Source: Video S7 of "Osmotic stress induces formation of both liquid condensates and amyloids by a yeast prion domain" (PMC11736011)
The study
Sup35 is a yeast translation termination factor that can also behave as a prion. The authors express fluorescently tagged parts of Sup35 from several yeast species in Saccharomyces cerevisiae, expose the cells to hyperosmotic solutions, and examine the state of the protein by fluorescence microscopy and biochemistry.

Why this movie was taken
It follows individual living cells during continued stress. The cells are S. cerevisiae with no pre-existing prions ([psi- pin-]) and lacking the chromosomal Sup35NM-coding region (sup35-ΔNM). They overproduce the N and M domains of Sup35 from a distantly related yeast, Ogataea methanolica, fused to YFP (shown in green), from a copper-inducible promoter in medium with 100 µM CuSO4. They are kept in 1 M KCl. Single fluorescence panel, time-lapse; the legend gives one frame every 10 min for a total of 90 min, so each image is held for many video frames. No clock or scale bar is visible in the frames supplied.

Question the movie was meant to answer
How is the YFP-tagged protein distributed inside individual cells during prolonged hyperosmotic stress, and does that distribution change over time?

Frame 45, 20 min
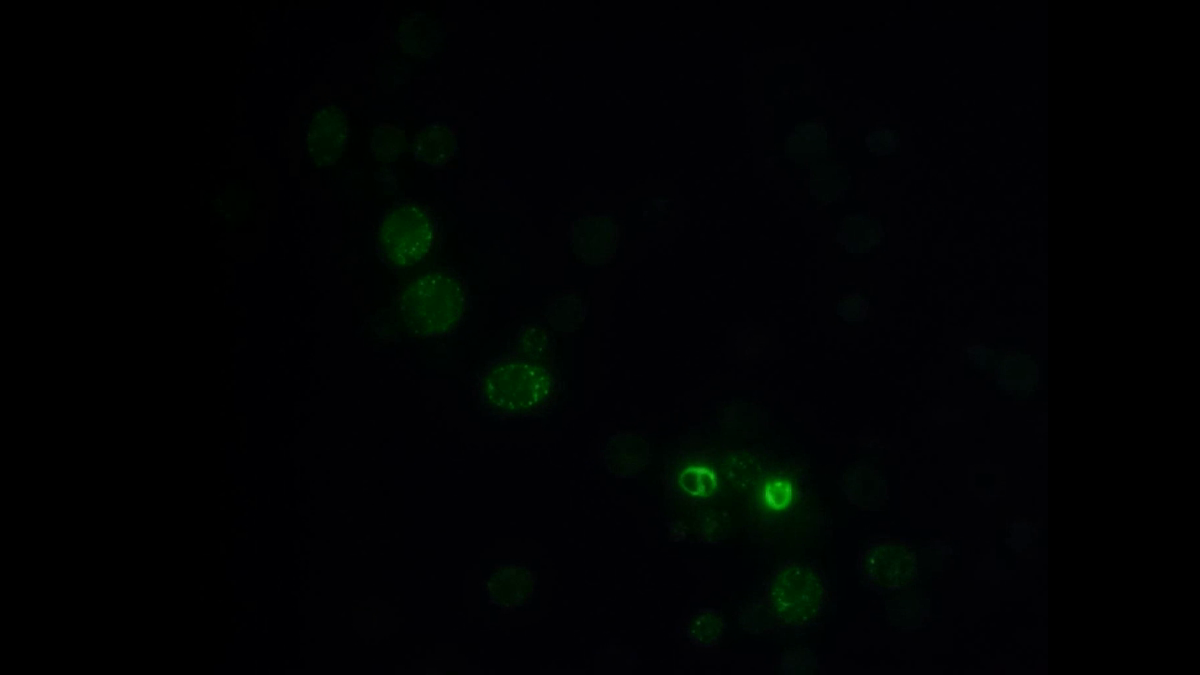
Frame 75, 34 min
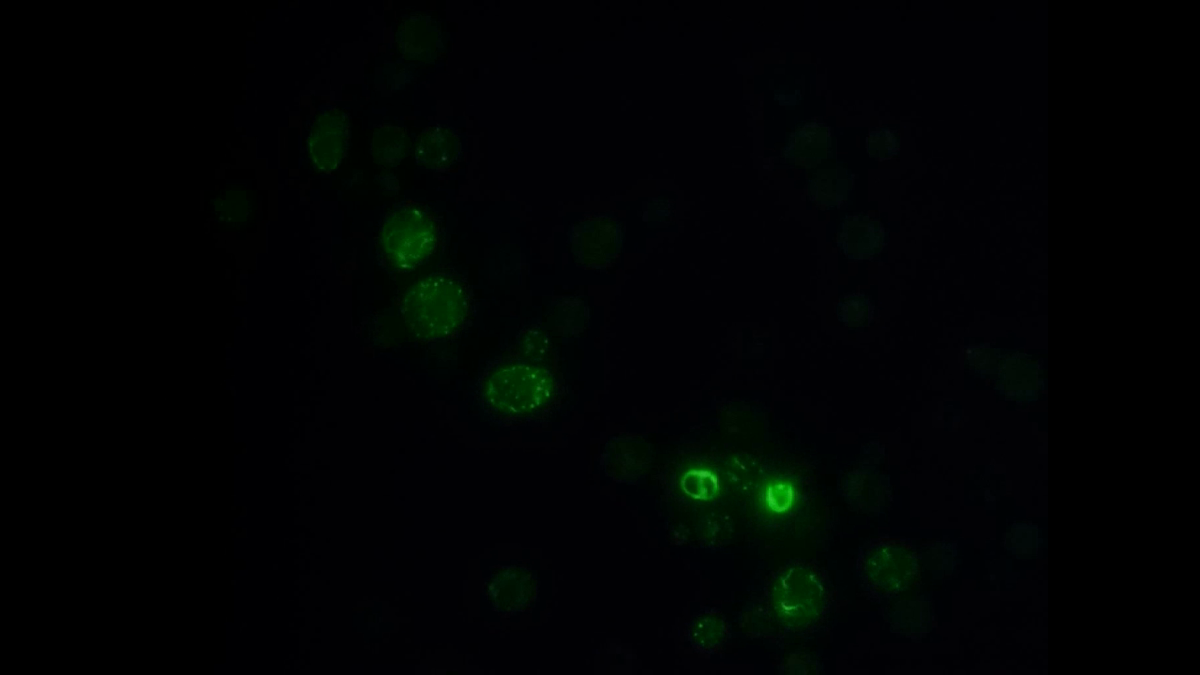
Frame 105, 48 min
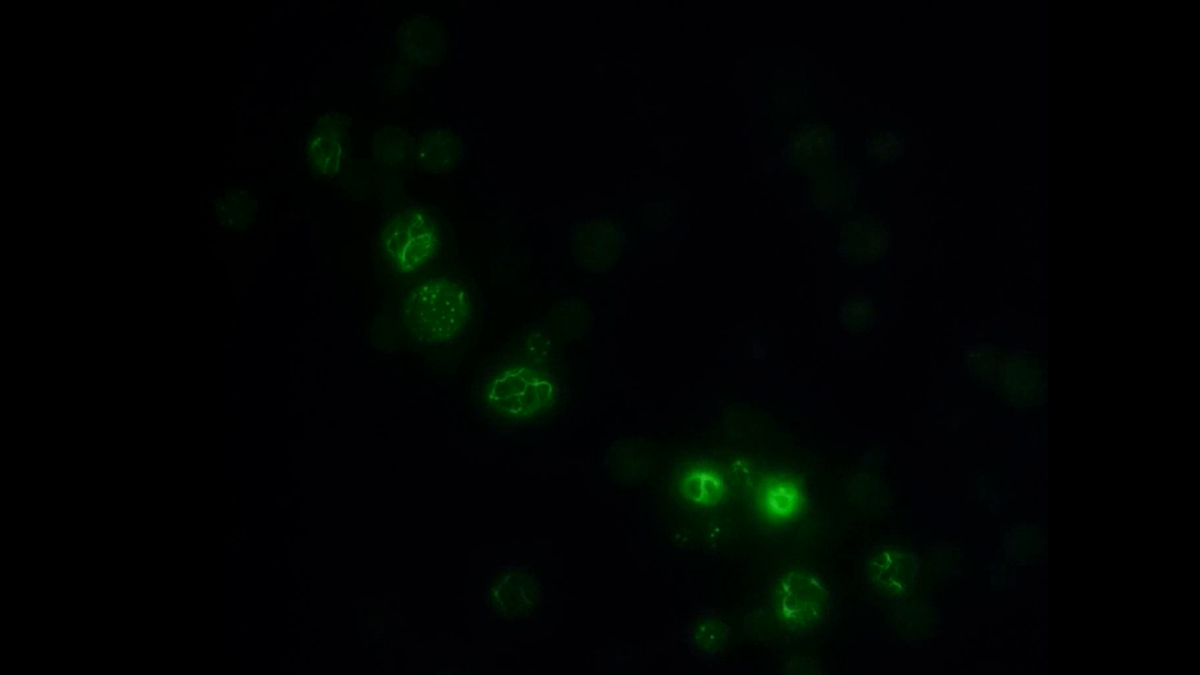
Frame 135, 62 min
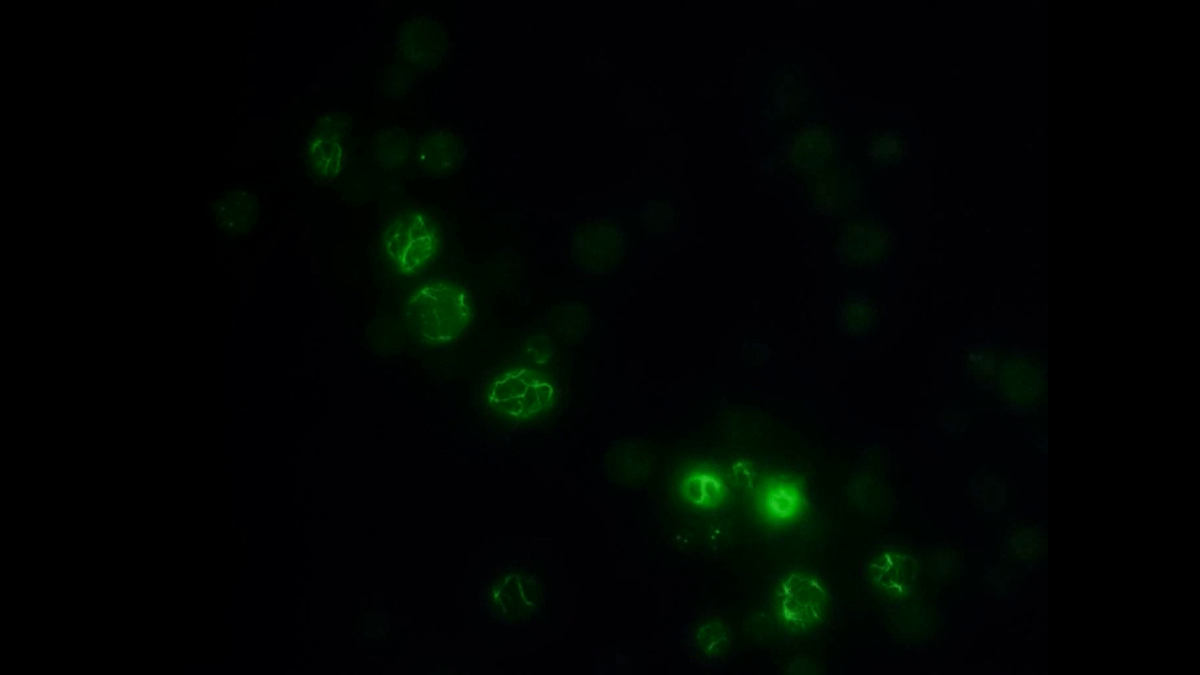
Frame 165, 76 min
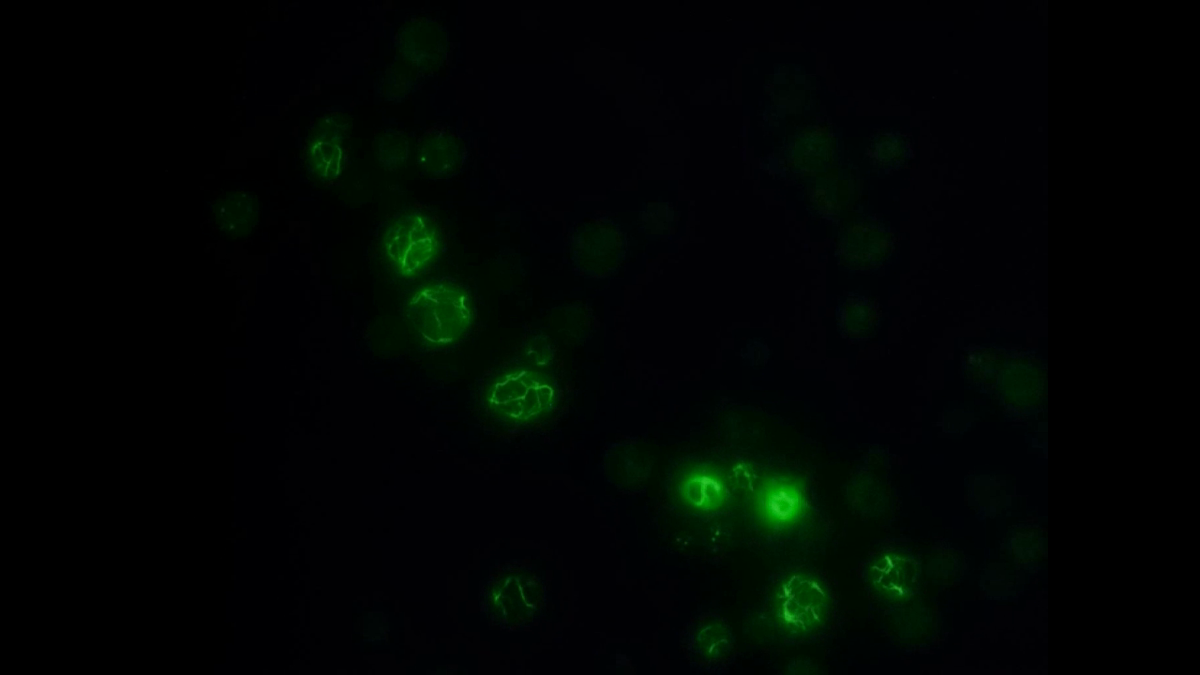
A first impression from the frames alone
NM foci are replaced by filaments across a whole cell within one image interval. Seen: the oval cell has many separate foci at frame 75 and a branching network with few separate foci at frame 105. Its neighbour has about two dozen foci and one edge streak at frame 105, then almost only threads and bundles at frame 135. No image catches either cell with roughly equal numbers of dots and filaments. Established: S. cerevisiae NM foci can coalesce into lines during prion induction, and amyloid growth is self-templating. Inference: after a slow start, growth sweeps through the cytoplasm and consumes or joins the foci, so the dots would be precursors or reserves and not end products. In a yeast without pre-existing prions, this would be a cell-by-cell view of a condensate-like state becoming a fibrous one.

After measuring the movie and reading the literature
Dots turn into fibres within single yeast cells
In salt-stressed yeast, two cells filled with separate dots of a prion-like protein were filled with threads in the next picture, about ten minutes later; the source paper already reports this change and prints one of these two cells as its example.

What cannot be tested here comes first: there is no z-stack, no faster imaging and no amyloid dye, so the true duration of the switch and the route from dot to thread stay open.

The observation itself is real, and it is the paper's own result. The movie holds eight images. The oval cell is printed, turned by 90 degrees, in Fig. 9A, whose labels put the images ten minutes apart. The two switches fall at about 30-40 and 40-50 minutes.

In the oval cell 15 point-like spots become 7 and its fine structure stops resembling the image before (correlation 0.38). In the neighbour 21 spots become 3 (0.50). The second switch has a control in the same interval: six converted cells and a cell that keeps its dots stay at 0.92-0.96, so refocusing does not explain it. The first coincides with a likely focal shift, and its abruptness is less secure.

It is not a rule. Of 13 cells followed, 11 gain elongated structures: 5 within one interval, 5 through a mixed image, 1 unclear; 2 keep dots. These classes were scored by eye by one observer. The oval cell and its neighbour each show one streak beforehand. Among sister movies, S8 shows a clear one-interval change after a long wait, S6 is quick to gradual, and S9 is confounded by focus, with one cell losing its foci without threads.

The best reading is delayed nucleation and then filament growth, cell by cell. That the threads are amyloid rests on the paper's ThT staining and gels, not on this movie. Whether threads are built from dots is unsettled. Threads pass over earlier dots above chance in the neighbour but not by the same test in the oval cell, and dot-only cells score as high, so the test cannot decide. The diffuse pool does not shrink in either named cell but does in cell 24. A growth front sweeping the cytoplasm was not seen.

The paper states the conversion, counts it (62 of 62 NM cells), times it and shows it in Fig. 9; Fig. S4A even prints a change within one ten-minute step. Earlier work followed Sup35 foci into lines and rings in [PIN+] cells (PMC5427932, PMC4287349). What is left is small: how often the change is fast, and where the protein comes from.

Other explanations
1. Focus change reveals filaments already there. For: likely focal shift at frames 75-105; no z-stack. Against: at 105-135, three tracked cells switch while seven others hold 0.92-0.96. Under 5% as the whole cause; 10-15% as a contributor to the oval's abruptness.
2. Foci join into filaments. For: overlap in the neighbour, rods in the S8 cell just before its network, threads running between former bright spots in cell 23. Against: no overlap in the oval by the top-15% test. About 30%.
3. Foci dissolve and filaments draw on soluble protein. For: S9 lower cell goes from 7 foci to 0 by image 5, no filaments by image 15 (1 cell); cell 24's diffuse fall. Against: no diffuse fall in the two named cells. About 30%. A mixture of 2 and 3, about 40%. These are splits within the main account.
4. Display scaling or new synthesis. The field dims then brightens (0.76, then 1.41), which makes absolute intensity unusable, but cannot turn dots into threads. Under 2%.

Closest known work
PMC11736011 (opened): nearest; same movie, same cell, same claim. Left over: share of one-interval against mixed cells, and the position and diffuse-pool measurements, all small-number.
PMC5427932 (opened, passages): 4D imaging of S. cerevisiae Sup35PrD-GFP; 92 cells followed from early foci to rings, lines or dots; lines grow from both ends; several foci can coalesce into one line or focus. Same: foci precede filaments in single cells. Differs: [PIN+] cells, no osmotic stress.
PMC4287349 (opened, abstract and summary passages): one perivacuolar dot grows into rings/lines; other dots disappear by the time rings grow. Matches the bystander option; [PIN+].
PMC13566377 (opened, passages): Sup35 deletions; condensates and filaments assayed separately, no time-lapse conversion in the passages returned.
PMC10533390 (abstract only): hnRNPA1 fibrils promoted at the condensate interface.

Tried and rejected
Dot/filament classifier by object length: merged rows of rim dots into 'filaments', dropped. Hessian ridge length: same weakness, supporting only. Late stillness as a sign of solidification: rejected, dot-only cell 7 is as still (0.93, 0.98). Correlation dips alone: not specific; S8 main cell and bud dip to -0.05 and 0.12 (neighbour 0.57) at images 6-7 with no filaments, and dim cell 10 dips throughout. Dot-filament overlap as proof of precursors: rejected, dot-only controls score high. Brightening as mass gain: rejected, filament-free cells brighten too.

